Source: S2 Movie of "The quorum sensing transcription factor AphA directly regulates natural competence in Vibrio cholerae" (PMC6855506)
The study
The authors map where AphA binds the V. cholerae genome and test what it does to the genes it binds and to natural competence, the uptake of DNA from the environment. DNA uptake uses a type IV pilus that can extend from and retract into the cell.

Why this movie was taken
It is one of a pair used to monitor pilus production in live cells. The strain is Ptac-tfoX (the competence activator TfoX is induced with IPTG instead of from its own promoter), ΔluxO, comEA-mCherry, with plasmid pAMCFaphA, which constitutively makes AphA with a C-terminal 3xFLAG tag, a form that binds DNA. The companion movie uses N-terminally tagged AphA, which cannot bind DNA. The pilin PilA carries a cysteine substitution (S67C) labelled with the dye AF488-maleimide, shown in green. Cells lie under a Gelzan pad. Single panel; imaged every 2 s for 2 min. A white scale bar is at top right; its length is not stated for the movie (1 µm in the related figure).

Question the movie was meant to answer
Do these cells produce pili during the two minutes, and if so, how do the pili behave?

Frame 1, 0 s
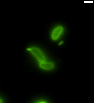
Vibrio cholerae takes up DNA with a type IV competence pilus, a polymer of PilA pilins drawn from an inner-membrane pool. From other work, the PilB motor drives assembly through an outer-membrane pore and PilT drives disassembly, which pulls bound DNA to the periplasm, where ComEA holds it. Here IPTG-induced TfoX switches on the competence programme, and deleting luxO locks the cells in their high-density state, when native AphA is normally low. The plasmid restores a DNA-binding AphA, so the test is whether pili are still made and still cycle while AphA can act on its targets.

At the start, the cells have already made PilA: AF488 outlines every in-focus cell envelope, probably because labelled pilins have been retracted into the membrane, though some nonspecific dye binding is possible. The elongated cell carries a short, bright projection at its free pole, most likely an extended pilus, about 0.5 µm if the bar is 1 µm. Its other end touches a second cell, either a sister or a neighbour. A similar rod lies just off the pole of the separate cell with no visible connection, perhaps a shed pilus. One frame cannot show whether the attached pilus is growing, retracting or stalled.

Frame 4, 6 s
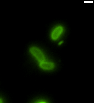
The elongated cell finishes extending its polar pilus and then takes it all back, so this pilus is dynamic even with DNA-binding AphA present. It was still growing at 0 s: by 2 s it reaches about 0.7 µm (if the bar is 1 µm), at 4 s only a bright stub remains at the pole, and by 6 s it is gone.

The shortening toward a fixed base points to retraction rather than breakage, although the last stub could also have left focus. The loss, roughly 0.2 µm/s, is probably PilT-powered, returning pilins to the inner membrane; in other work, losing PilT slows this pilus's retraction about 50-fold (PMC6821130). The fibre would hold about 700 pilins at 1 nm each and carries roughly a tenth of the cell's visible label. The envelope does not visibly brighten by 6 s, but a return that small, spread over the cell, could be hidden by its slight loss of focus. At 2 s the brighter base probably means overlapping pili or a fibre tilted out of the focal plane.

The rod beside the separate cell keeps its length and place, which fits a shed pilus that no motor can retract.

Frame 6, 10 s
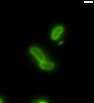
The cells are in a pause between pilus cycles: no in-focus cell extends a new pilus from 6 to 10 s. The elongated cell's free pole stays bare, even at 10 s when its envelope is sharply focused, which strengthens the reading that its pilus was fully retracted rather than hidden out of focus. Pauses like this are expected if each extension needs a fresh start, with the PilB motor engaging a pilus machine and pilins being drawn from the membrane pool. The labelled envelope shows that PilA is still plentiful, so the pause probably reflects the timing of initiation rather than lack of pilin. Four seconds is too short to say whether AphA affects that timing.

The rod beside the separate cell again neither shortens nor moves away, as expected for a shed pilus held under the pad. The slightly brighter contact between the two touching cells is probably overlapping envelopes coming into focus, not pilin gathering there.

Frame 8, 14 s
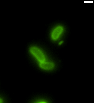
The cells stay between pilus cycles: no new pilus appears at any in-focus envelope from 10 to 14 s. The elongated cell's free pole has now been bare for about 8 s, longer than the few seconds in which it finished and retracted its last pilus. If that cell is typical, starting a new pilus, rather than extending or retracting one, probably takes up most of the cycle. A pilus shorter than the optical blur, or one pointing out of focus, could still be missed.

The elongated cell's envelope has gained about a quarter in PilA signal since 6 s while the other two have dimmed slightly. That is more than its pilus could return, so the cell is probably settling into focus rather than gaining pilin.

The other two in-focus cells have shown no attached pilus since the movie began. The separate cell's envelope is at least as strongly labelled as the elongated cell's, the third cell's somewhat less. Having PilA is therefore not enough to keep a pilus extended, and each cell probably fires its machines independently. Only the companion movie can show whether DNA-binding AphA lengthens these pauses. The presumed shed pilus is unchanged.

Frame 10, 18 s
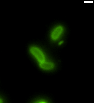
The cells remain between pilus cycles: none of the three in-focus cells extends a visible pilus from 14 to 18 s, and the elongated cell's free pole has now been bare for about 12 s. The tally so far is one pilus cycle among three cells in 18 s, which is too few to give a rate or to say whether DNA-binding AphA lowers it.

The presumed shed pilus adds something by not changing. If it is a PilA fibre, it has kept its length for 18 s with no cell attached, whereas the elongated cell's pilus disappeared within about 4 s of its longest point. A free fibre therefore does not readily fall apart into pilins, which supports the view that the earlier shortening was driven by the cell's retraction machinery at the fibre's base, rather than by spontaneous disassembly.

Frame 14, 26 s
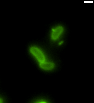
The separate cell, which had shown no attached pilus until now, begins extending one. Its envelope is smooth at 20 s, a bright PilA spot appears on its flank at 22 s, and the spot pushes out slowly into a short projection by 26 s, reaching about 0.3 µm if the bar is 1 µm. PilB is probably feeding labelled pilins from the inner-membrane pool into a fibre growing through the outer-membrane pore. The bright base appears to overlap the cell body, so the fibre probably leaves from the upper or lower surface and tilts outward, making its true length greater and its growth faster than it looks.

This pilus emerges from the flank, unlike the elongated cell's polar one, so pilus machines are not confined to poles. The elongated cell stays bare, which supports independent firing. Two of the three in-focus cells have now extended pili, so DNA-binding AphA does not abolish pilus assembly. The presumed shed pilus is unchanged.

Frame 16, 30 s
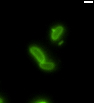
The separate cell's flank pilus makes its largest visible advance and then may be turning toward retraction. From 26 to 28 s its tip moves out by about 0.1 µm, more than in the previous 4 s, and the fibre reaches about 0.4 µm if the bar is 1 µm. By 30 s the tip has slipped back by about 0.05 µm: the outer part is fainter while the base, where the fibre meets the envelope, is broader and brighter. PilB has probably stopped adding pilins, and PilT may be starting to draw the fibre back in. However, the step back is near the limit of what can be resolved, and the envelope also comes into sharper focus at 30 s, so a fibre tilted out of that plane could look fainter at its tip without shortening.

This pilus has now lasted about 8 s since its first spot, so it is not a momentary flicker of membrane pilin. The elongated cell's free pole has stayed bare for about 24 s, and its neighbour still shows no pilus, in keeping with sparse, independent initiation. The presumed shed pilus keeps its length.

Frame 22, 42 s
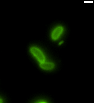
The separate cell takes back its flank pilus, completing a second full cycle despite DNA-binding AphA. The projection and its bright base are both present at 30 s and gone by 32 s, and the flank stays smooth through 42 s. This supports the earlier suspicion that retraction was beginning. No loose fragment or stub appears and the envelope is still in focus, so PilT-powered retraction is more likely than breakage or a focus change, although a detached fibre could have left the focal plane within one 2 s gap.

Losing about 0.4 µm in 2 s implies at least about 0.2 µm/s if the bar is 1 µm, similar to the first pilus. Growth took about 6 s, so this pilus went in faster than it came out.

No cell has a projecting pilus from 32 to 42 s. At 40 and 42 s, however, a faint PilA spot stands out on the elongated cell's flank, about a seventh brighter than the envelope on either side. It may be pilins gathering at a machine or a pilus too short to resolve. That cell's pole has been bare for about 36 s, again suggesting that initiation limits cycling. The presumed shed pilus persists unchanged.

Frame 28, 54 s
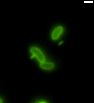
The elongated cell extends a second pilus, this time from its flank, out of the PilA spot first seen there at 40 s. The spot, which began about 34 s after the polar pilus was gone, strengthens at 44 s, is distinct by 46 s, breaks the outline by 48 s and lengthens steadily to 54 s. The spot was therefore the start of assembly, probably a pilus still too short to resolve or pointing along the line of sight. The fibre is now about 0.6 µm if the bar is 1 µm, counting the bright base that overlaps the cell body, so it probably leaves from the upper or lower surface.

The tip advances at roughly 0.05 to 0.06 µm/s, faster than the separate cell's, which may have been tilted more. At the roughly 1 nm per pilin known for type IV pili, PilB would be adding some 50 to 60 pilins per second.

The first pole stays bare, so one cell can extend from different sites, although whether this machine was already in place is unknown. With DNA-binding AphA present, the cell can still start another round of assembly. The other cells show no new pilus, and the presumed shed one persists.

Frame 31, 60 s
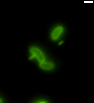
The elongated cell keeps extending its flank pilus, but assembly is slowing and may be near its end. From 54 to 60 s the fibre grows by about 0.2 µm to roughly 0.8 µm, if the bar is 1 µm. More than half of that gain comes by 56 s, and the tip barely advances from 58 to 60 s. The base holds its place and the fibre stays straight, as expected if PilB adds pilins at an anchored machine and pushes the older fibre outward.

The slowdown probably means PilB is disengaging or pausing. Local pilin shortage seems less likely given the well-labelled envelope, but is not excluded. The cell outlines also blur as focus drifts, so a tilting tip could hide a little growth. No retraction is visible yet.

This pilus has lasted about 14 s since it became distinct and about 20 s since its first faint spot, and is the longest so far, so DNA-binding AphA does not prevent sustained extension. The other two cells show no new pilus, and the presumed shed one is unchanged.

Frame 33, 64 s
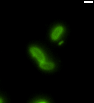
The elongated cell takes back its flank pilus, probably using PilT, and so nearly completes a third cycle with DNA-binding AphA present. The tip draws back by only about 0.1 µm by 62 s, if the bar is 1 µm, and the fibre looks thinner and fainter at its outer end. By 64 s only a small PilA bump remains on the flank where the base was.

This fits the earlier view that PilB was stopping: the tip stalls, then reverses. Losing about 0.5 µm or more between 62 and 64 s implies at least about 0.25 µm/s, several times faster than growth and similar to the earlier retractions. The remaining stub and the lack of a loose piece favour retraction over breakage, although a fragment could have left focus.

No bound DNA is labelled, so whether this pilus pulled anything in is unknown. The other cells stay without a visible pilus, and the presumed shed one is unchanged.

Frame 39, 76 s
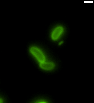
The elongated cell finishes its third observed retraction and then goes quiet along with the others. The PilA bump left on its flank at 64 s is gone by 66 s, and the flank stays smooth to 76 s even as the envelope comes into sharper focus. A stub that vanishes into the envelope supports complete retraction, with the last pilins probably returning to the inner membrane, rather than a fibre that broke and left its base behind.

No cell starts another pilus in the next 10 s. The count is now three pili in 76 s, two from the elongated cell and one from the separate cell, while the third cell has shown none despite its labelled envelope. Assembly with DNA-binding AphA is therefore repeated but sparse; whether AphA makes it sparse needs the companion movie.

The presumed shed pilus dims a little but keeps its length, so bleaching or focus is likelier than pilin loss.

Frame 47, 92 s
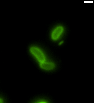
The cells stay in a shared pause, and no in-focus envelope grows a lasting PilA spot or projection from 76 to 92 s. The elongated cell has now been bare for about 26 s and the separate cell for about 60 s, while the third cell has still shown no pilus.

The two pili seen from start to finish lasted roughly 10 and 25 s, counting from their first spots, so these machines probably spend most of their time idle. Across the three cells, a pilus has been visible for only about a seventh of the total time watched. The envelopes remain clearly labelled, so running out of PilA is an unlikely reason for the quiet. Rare initiation fits better. In other work on this pilus, the minor pilins that prime a new fibre are scarce relative to PilA, and making more of them greatly raises how often pili cycle (PMC13249403). Light damage late in the movie could also slow new starts. With so few events, a pause of this length may simply be chance, and says nothing by itself about AphA.

The presumed shed pilus keeps its length and place.

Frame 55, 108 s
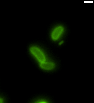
The cells remain paused: none of the three in-focus envelopes forms a lasting PilA spot or projection from 92 to 108 s. The elongated cell has now been bare for about 42 s, a little longer than the roughly 34 s between its polar pilus and the first flank spot, but one earlier gap is too little to call this unusual or to conclude that its pilus machines have shut down. Only two new starts have been seen among three cells in 108 s. At that rate, a gap of this length across all three would occur by chance quite often, so light damage or a late effect of AphA is not needed to explain it.

The envelopes keep a clear PilA signal, so pilin is still there to be assembled. The presumed shed pilus keeps its length and place, again showing no spontaneous disassembly; it has dimmed by roughly a third, which without shortening points to bleaching or focus.

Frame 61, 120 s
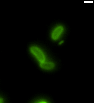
The cells end the movie still paused: no in-focus envelope forms a lasting PilA spot or projection from 108 to 120 s. The elongated cell has now been bare for about 54 s, against its earlier gap of about 34 s, and the separate cell for about 88 s. The third cell never showed a pilus. With so few starts, chance, gradual light damage and AphA cannot be told apart as causes of this late quiet.

Over two minutes, two of three cells made three pili, each under about 1 µm if the bar is 1 µm, and each was apparently retracted, with growth slower than retraction in the two followed throughout. This is within what other work reports for TfoX-induced, ΔluxO cells, where over 40% assemble a pilus in 2 min and most show no more than two (PMC13249403). Cells with DNA-binding AphA can therefore make and cycle competence pili when TfoX is supplied from Ptac, which bypasses any control AphA exerts at the native tfoX promoter. Whether AphA changes how often pili start needs the companion movie and many more cells. The presumed shed pilus lasts to the end at the same length.

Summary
TfoX, induced from Ptac, switches on competence genes, and the cells make PilA pilin. From other work, PilB assembles pilins from an inner-membrane pool into a fibre, and PilT disassembles it, pulling bound DNA inward to ComEA. AF488 outlines the envelopes throughout, probably reporting labelled PilA in that pool.

The elongated cell has a polar pilus at 0 s that lengthens to about 0.7 µm by 2 s (lengths assume a 1 µm bar) and is gone by 6 s. The separate cell extends a flank pilus from 22 s to about 0.4 µm at 28 s and loses it by 32 s. The elongated cell then gains a faint PilA spot on its flank at 40 s, which is distinct by 46 s and becomes a pilus of about 0.8 µm at 60 s; it shrinks to a stub by 64 s and is gone by 66 s. No in-focus cell shows another pilus through 120 s. The third in-focus cell never shows one. A detached rod, probably a shed pilus, persists throughout.

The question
Yes: cells carrying DNA-binding AphA produce pili, and these are dynamic. Two of three in-focus cells make three short pili. The frames at 0–6 s, 22–32 s and 40–66 s show them lengthening and then disappearing; the 2–6 s and 60–66 s frames best support retraction, because the fibres shorten toward their bases. In other work on TfoX-induced, ΔluxO cells, over 40% assemble a pilus in 2 min and most show no more than two (PMC13249403), so this activity is not obviously unusual.

The movie therefore answers its own question clearly for these cells, but only partly addresses AphA's effect. TfoX comes from Ptac, so control at the native tfoX promoter is bypassed. In the companion movie, cells with AphA that cannot bind DNA also show a few short-lived pili, at the start and again at about 30–38 s, so this pair gives no sign of a large difference. Whether AphA changes pilus frequency, length or speed needs many more cells. DNA uptake is not shown.

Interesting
1. Retraction outpaces growth: the elongated cell's flank pilus grows at roughly 0.05–0.06 µm/s and the separate cell's more slowly still, but both shorten at about 0.2 µm/s or more. Slow assembly and fast PilT-powered disassembly could explain this; losing PilT slows retraction of this pilus about 50-fold (PMC6821130). Confidence is moderate, given 2 s sampling and possible tilt. Faster, three-dimensional imaging with and without pilT would test it.

2. One cell uses both a pole and its flank, with about 34 s between losing the first pilus and the first sign of the next. Several machines may lie around the envelope, with initiation limiting how often they fire; elsewhere, extra minor pilins, which prime new fibres, raise that frequency (PMC13249403). I am confident about the different sites, less so about the limiting step here. Tagging PilQ and PilB while tracking pili, and raising minor pilin levels, would test whether machines pre-exist and what starts growth.

3. The detached rod keeps its length for two minutes. If it is a pilus, free fibres are stable and shortening needs the cell's machinery. Its identity is uncertain; it could be labelled membrane debris. A membrane dye, a control with PilA lacking the cysteine, and counts of free rods with and without pilT would help.

